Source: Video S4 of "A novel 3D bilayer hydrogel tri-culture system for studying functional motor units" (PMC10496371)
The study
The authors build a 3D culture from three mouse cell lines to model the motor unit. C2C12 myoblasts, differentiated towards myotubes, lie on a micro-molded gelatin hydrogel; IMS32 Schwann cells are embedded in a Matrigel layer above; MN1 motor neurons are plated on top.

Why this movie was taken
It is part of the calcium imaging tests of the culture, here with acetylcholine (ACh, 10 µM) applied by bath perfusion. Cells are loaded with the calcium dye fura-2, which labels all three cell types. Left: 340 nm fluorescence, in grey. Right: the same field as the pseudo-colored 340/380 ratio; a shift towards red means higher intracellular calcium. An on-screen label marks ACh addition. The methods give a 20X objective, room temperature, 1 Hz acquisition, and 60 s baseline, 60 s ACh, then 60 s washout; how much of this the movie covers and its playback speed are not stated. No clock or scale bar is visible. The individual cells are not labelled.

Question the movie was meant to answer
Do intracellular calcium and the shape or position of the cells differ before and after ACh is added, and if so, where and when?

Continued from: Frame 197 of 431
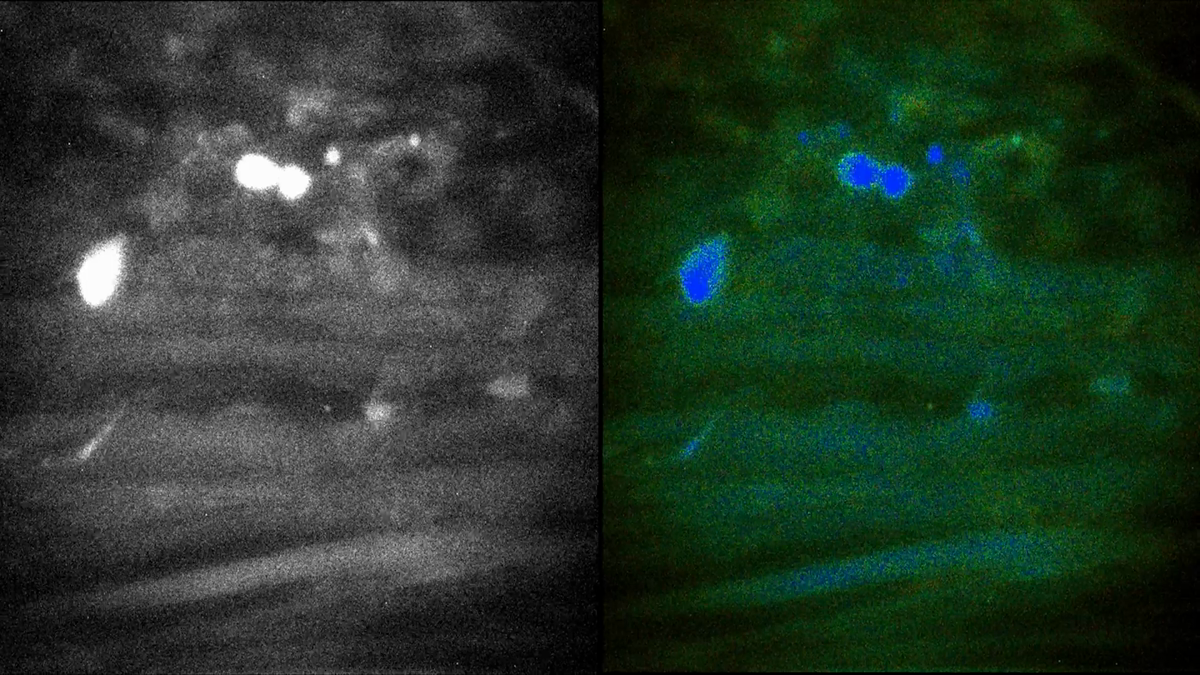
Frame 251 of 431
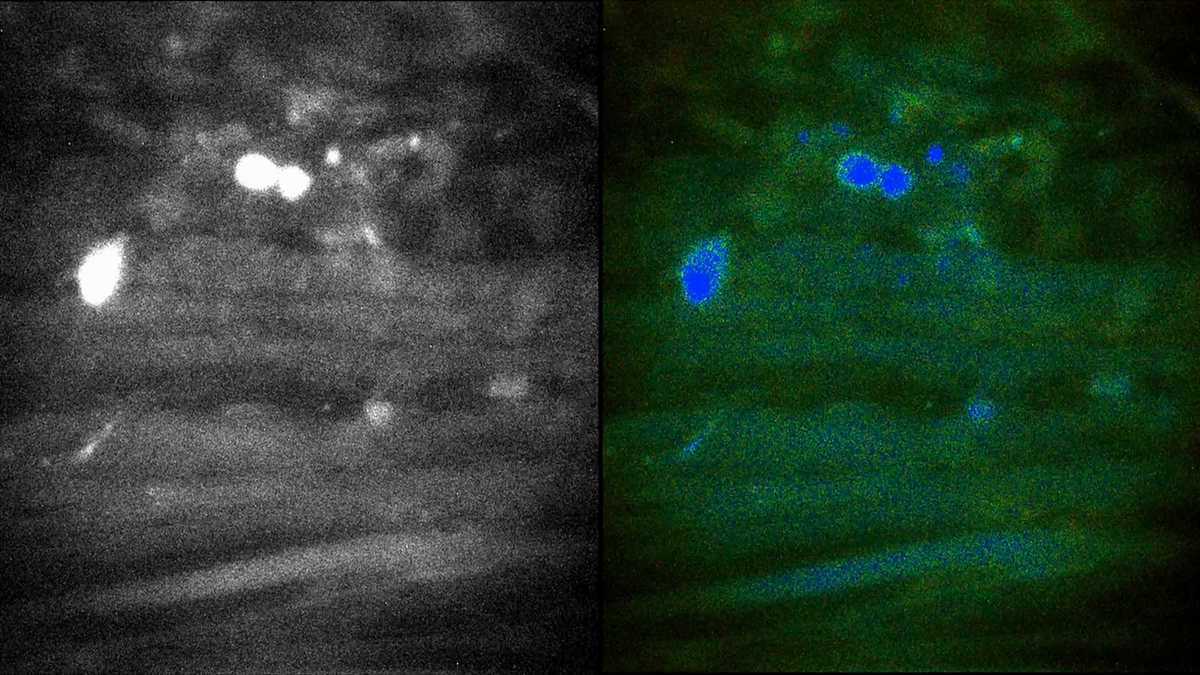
The muscle remains at rest, with no sign that its calcium stores have opened. The myotube-like bands keep a low 340/380 ratio without a wave or upward drift, their edges neither shorten nor bulge, and ACh is still not marked as added. Resting calcium entry and removal therefore still appear matched.

The cells on the muscle remain still. The thin process, the small cell at the muscle's upper edge and the paired bright cells keep their positions and outlines. Only the tapered cell has crept, by about 1% of its width since roughly frame 150, far too slowly for a twitch. A muscle that neither raises its calcium nor pulls on its neighbours for this long gives a steady reference for judging the ACh response.

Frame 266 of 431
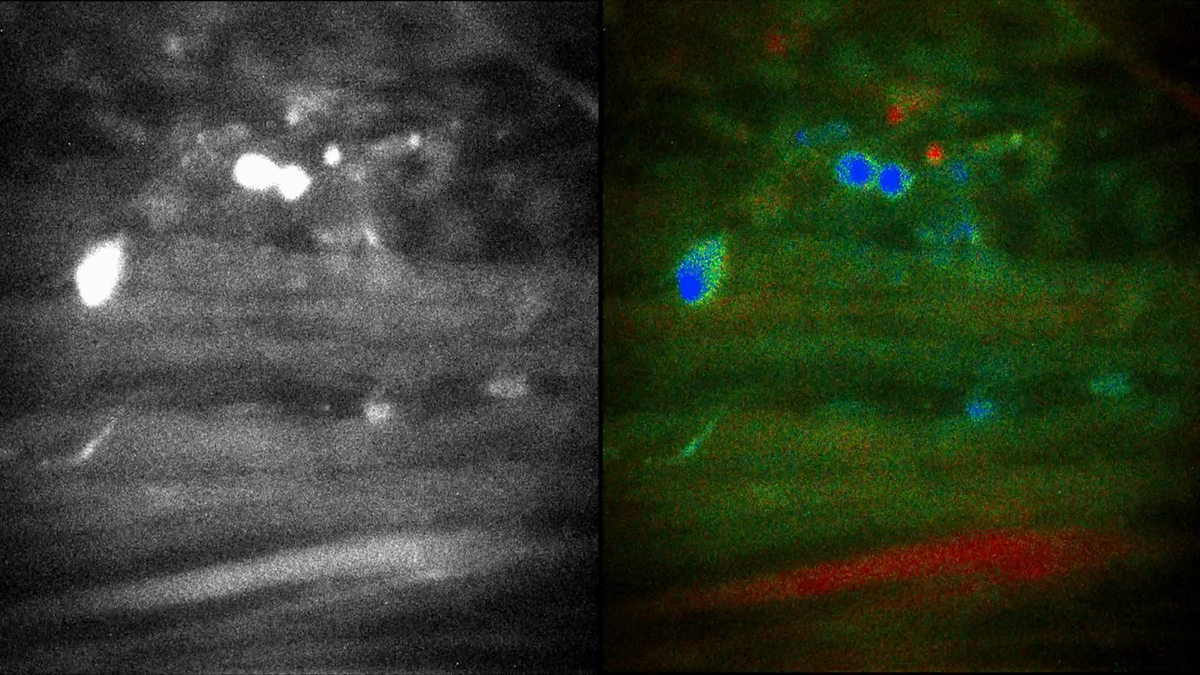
The muscle makes its first clear calcium response. The oblique myotube-like band stays at its resting ratio until about frame 259, begins to rise at 261 along nearly its whole length, and is very high by 266. Its 340 nm signal brightens too, as fura-2 does when it binds calcium. A rise that reaches the whole band within one or two images fits membrane depolarisation spreading fast along a myotube and opening its calcium channels and stores. Neighbouring bands start at about 262 to 264 and are still climbing at 266, so they lag rather than fail to respond.

A small cell above the muscle leads by a single image, at 259; two more small cells and the fibre-like line in the far corner rise with the oblique band, at 261 to 262. Superfused agonist reaches membranes unevenly (PMC5593883), so these staggered starts fit ACh arriving through the gel, although no label shows yet and spontaneous activity remains possible. The tissue has not shortened; the first slight shift of the large cells comes only at 266, after calcium has risen.

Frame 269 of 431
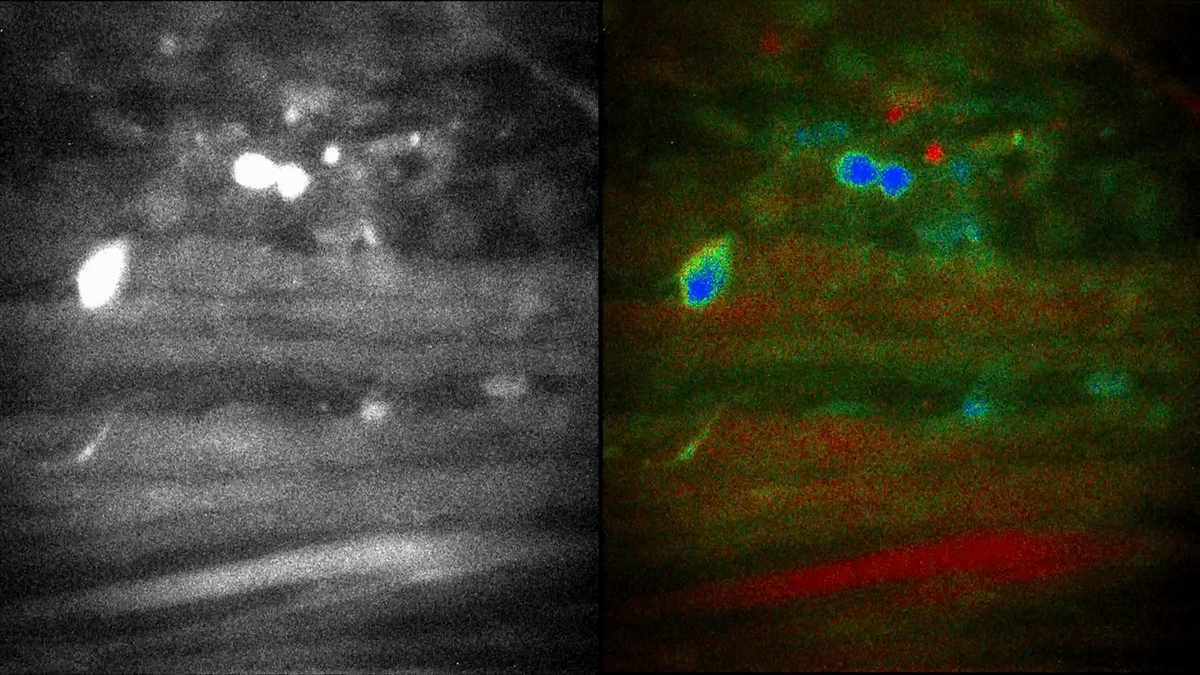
The calcium response keeps building across the muscle, and the muscle begins to contract. The bands nearest the tapered cell and the thin process, already rising at frame 266, climb steeply through 269, while the oblique band stays near the top of the display. Part of the difference between bands is therefore delay. ACh diffusing through the gel at uneven rates could stagger receptor opening, with each myotube then depolarising and releasing its own stores or admitting calcium. There is still no ACh label, so this remains an inference.

At frame 267 the cells on the upper muscle shift together toward the tapered cell's end, as if muscle at or beyond that side pulled first. By 269 the tapered cell has reversed and moves toward the middle of the muscle, while the small cells between the bands continue the other way, so the tissue between them has shortened by 1 to 2%, more than ten times its scatter at rest. Movement starting after the calcium rise is the order expected of contraction. The tapered cell's rim also reads higher, but its motion and saturation make that unreliable.

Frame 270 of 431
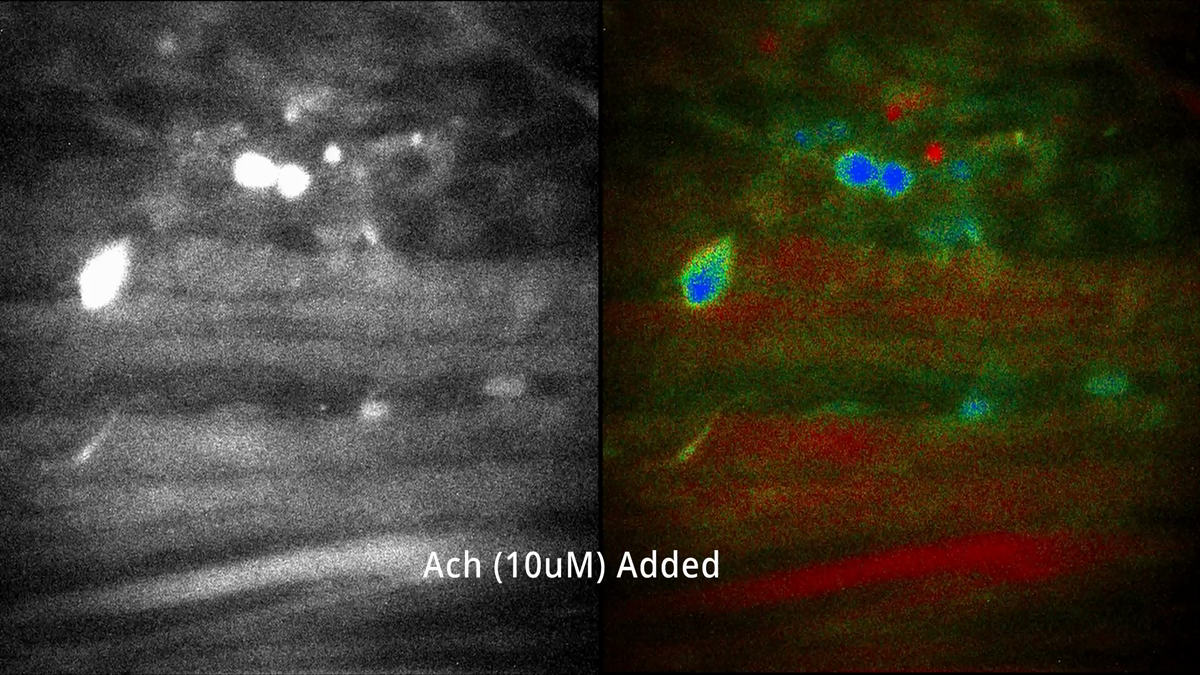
The muscle's calcium response goes on building in the step where ACh is first marked as added. The ratio rises further in the bands around the tapered cell and the thin process, and along the muscle's upper edge, while the oblique band stays high. More receptors are probably opening as ACh spreads, so each myotube admits or releases more calcium.

The label comes after the first rises, at about frames 259 to 261, so its timing cannot prove cause. After so long a quiet baseline, a late-placed label is the likelier explanation, but spontaneous activity starting just before ACh arrived is not excluded.

The muscle is contracting more strongly. The tapered cell moves further toward the middle, the small cells between the bands move to meet it, and the tissue between them is now nearly 3% shorter than at rest in the closer pair. The thin process and the fibre-like line in the far corner are carried along. Nothing comparable occurred during baseline.

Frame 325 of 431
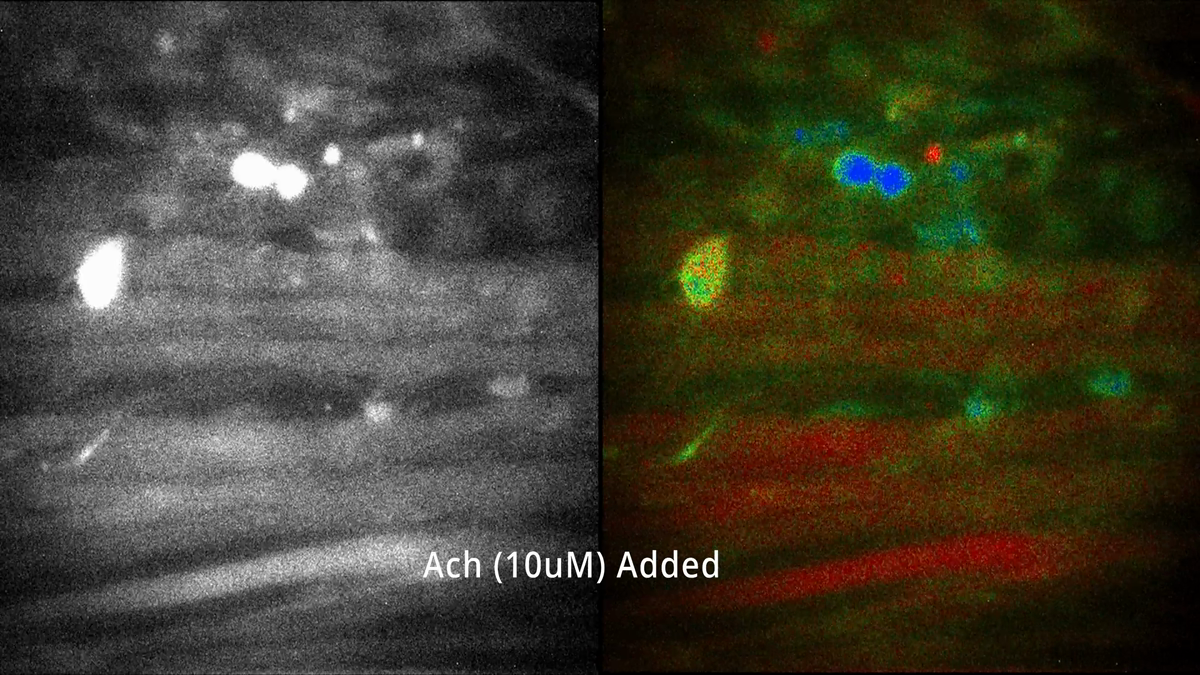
The muscle reaches its peak of contraction and calcium, then relaxes. The tapered cell and the small cells between the bands converge until about frame 280, when the tissue between them is some 3 to 4% shorter than at rest; they separate again, and by 325 almost all of this shortening is gone. Most bands reach their highest ratio at about frames 278 to 286, while the oblique band stays at the top of the display until about 300. All are still far above baseline at 325.

Relaxation thus runs ahead of the fura-2 ratio. Fura-2 binds calcium tightly, so it can stay near saturation after calcium has fallen too low to sustain force; the clipped display hides such a fall too. SERCA is probably outpacing calcium release and entry as receptors desensitise, a state in which they stay closed with ACh still bound (PMC8366537), although washout could contribute.

The tapered cell rises more slowly and stays raised, whereas the paired cells, equally saturated at 340 nm, barely change. Saturation alone therefore does not produce its rise, and real calcium entry or release is plausible. One small cell above the muscle has recovered about halfway, while its neighbour stays high.

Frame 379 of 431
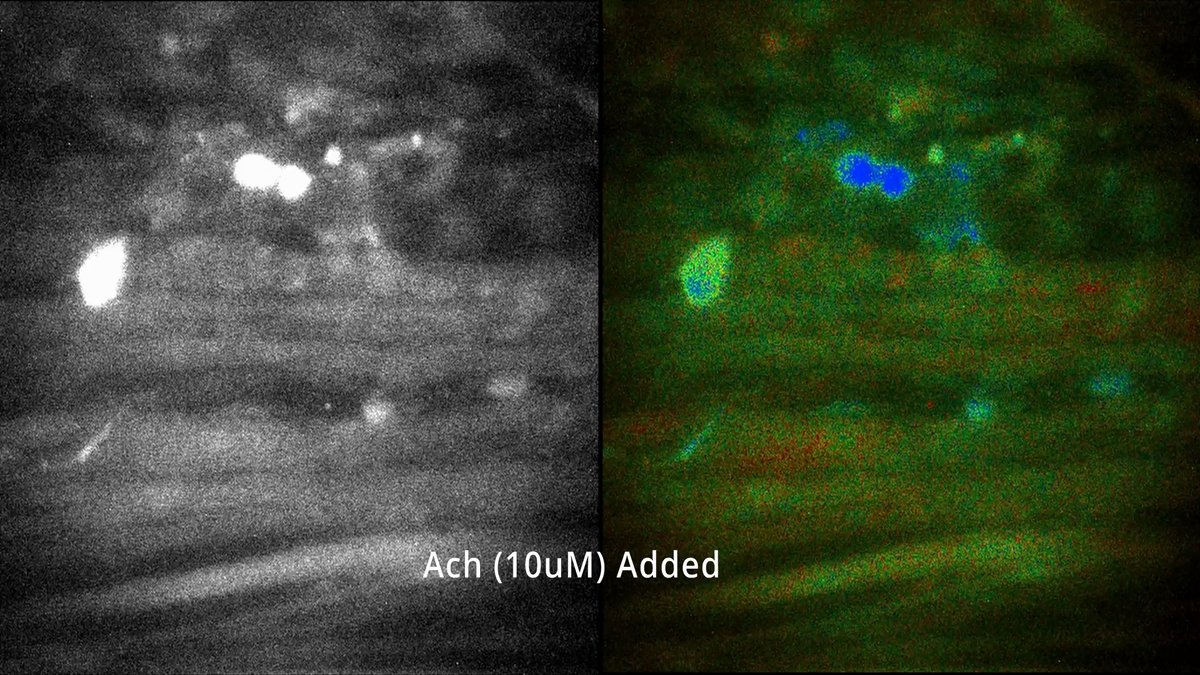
The muscle is clearing calcium but is only about halfway back to rest. The neighbouring bands fall first. The oblique band is still high at frame 334, drops through about 361, and by 379 has recovered roughly half of its displayed rise, with its 340 nm signal still brighter than at baseline. A higher patch persists in the band near the thin process. Recovery over many frames, without a second rise, fits SERCA and surface-membrane extrusion outpacing a shrinking calcium release. Receptor desensitisation and ACh washout could both reduce that release, and the label, still on, does not separate them.

The small cell that had stayed high above the muscle falls through this interval but is also only about halfway back at 379, as is the tapered cell; the thin process has gone somewhat further. Their decline makes dye loss a weaker explanation for the tapered cell's earlier rise and favours real, reversible calcium entry or release, though saturation still prevents measuring it.

The muscle's shortening was almost entirely reversed before this interval. What remains is a slow recoil of the process and of a faint cell far above the muscle, as the gel settles.

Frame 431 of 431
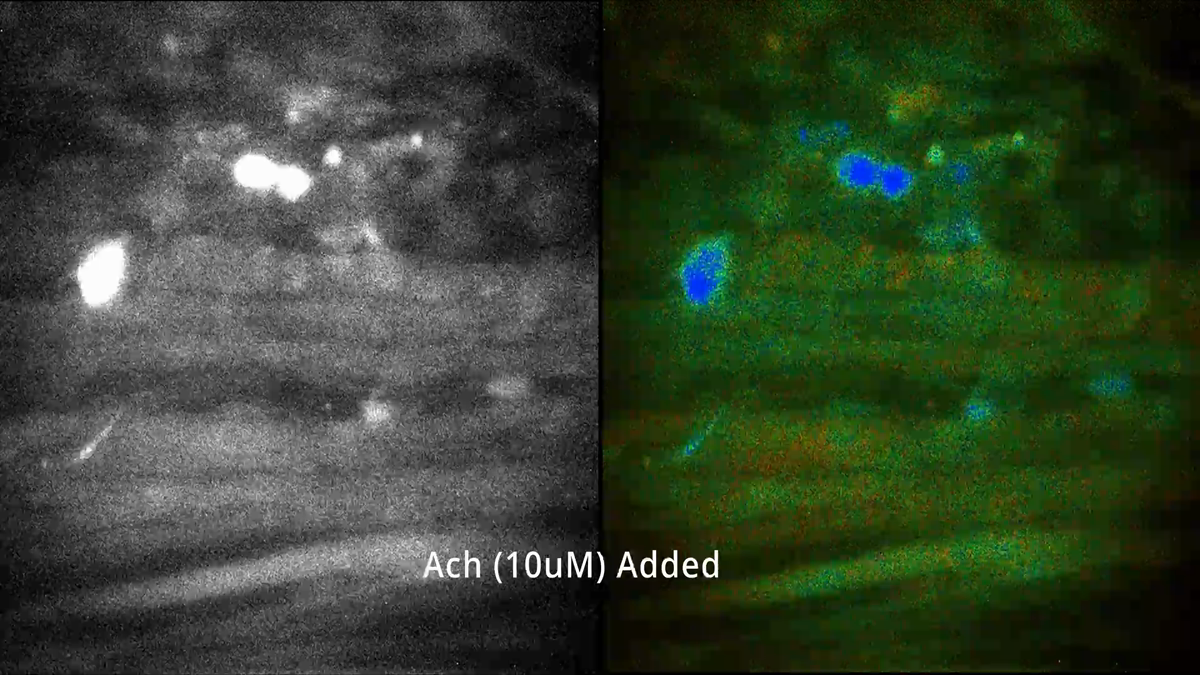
The muscle's recovery slows almost to a plateau before it reaches rest. The bands, including the oblique one, drift only slightly further down and end with about a third of their displayed rise still present, and the patch near the thin process remains higher than its surroundings. There is no second rise. SERCA and surface extrusion seem now to be nearly balanced by some continuing calcium entry or leak, perhaps because ACh is not fully removed or a fraction of receptors stays active; the label never separates these, and a lasting change in dye signal is not excluded.

The tapered cell, in contrast, completes nearly all of its later recovery. Its low ratio appears first at its lower end, which also started lowest, and extends through most of the cell by 431; because its signal is saturated, this apparent spread need not be a true calcium gradient. It clears calcium later than the muscle but more completely, which suggests a different cell type or different calcium handling. The small cell that stayed high longest above the muscle has not fully recovered.

The cells end close to where they began, within about 1% along the muscle. Overall, the movie shows a staggered calcium rise, a reversible contraction of a few per cent and incomplete calcium recovery around ACh addition; functional nerve–muscle synapses remain untested.

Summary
Bath-applied ACh should open nicotinic receptors on muscle and depolarise it, so that calcium is released from stores through Cav1.1 and RyR1; SERCA and surface extrusion then restore rest. In human myotubes, voltage-gated entry, with a large T-type share, also carries the cholinergic response (PMC13264364). The movie shows only the calcium and movement; the molecular steps come from other work.

The muscle kept a low, steady fura-2 ratio and did not move until about frame 259; a field-wide brightening at frames 133–141 was not cellular. A small cell above the muscle rose first, at 259, one image before the oblique myotube-like band at 261; neighbouring bands followed at 262–264, all before the ACh label at 270. The tissue moved from 266–267, shortened by about 3–4% near frame 280 and had relaxed almost fully by 325. Most bands peaked near 278–286, and the oblique band stayed at the top of the display until about 300. The tapered cell rose and recovered later. By 379 the muscle was only about halfway back, and at 431 about a third of its displayed rise remained. Receptor desensitisation and ACh washout could both explain the decline.

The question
Intracellular calcium clearly differs: low at frames 1–258, raised in the oblique band and small upper cells by 262–266, across nearly all bands by 269–286, and partly recovered by 431. The 340 nm signal rises with the ratio in the muscle bands, which supports a real rise. Shape and position also differ. The tapered cell and the small cells between the bands converged at 269–280 and separated by 325, a reversible shortening tens of times larger than the baseline scatter; final positions are within about 1% of the starting ones along the muscle. The calcium rise came before the movement, as in contraction. Because both began before the label, and no control perfusion is shown, ACh is the probable cause rather than a proven one. The file holds about 260–270 separate images, so at 1 Hz it would outlast the stated 180 s; times in seconds are therefore uncertain. Saturated cells cannot be compared reliably.

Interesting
First, a small cell above the muscle rose one image before it, at 259 versus 261. It may have met ACh sooner, or be a neuron or Schwann cell with its own receptors. The order is fairly certain, the reason is not. Cell-type reporters, faster imaging, a perfused tracer dye and selective nicotinic and muscarinic blockers would test this.

Second, responses were uneven: the oblique band rose earliest and fastest, the small cells between the bands rose least, and the paired bright cells hardly changed although the tapered cell, equally saturated, did. This argues against a field-wide optical artefact and suggests differences in receptors, maturity, cell type or ACh access. I am confident of the difference, not its cause. Repeat ACh and caffeine pulses, followed by staining for receptors, RyR1 and myosin, could separate these.

Third, the muscle relaxed by 325 while its fura-2 ratio was still high. Tight calcium binding by fura-2 and a clipped display could hide an earlier fall in calcium; alternatively, contraction may fade for other reasons, such as fatigue of immature sarcomeres. I am confident of the timing and favour the dye explanation only moderately. A low-affinity calcium dye with a force or displacement record, and a myosin blocker, would distinguish them.

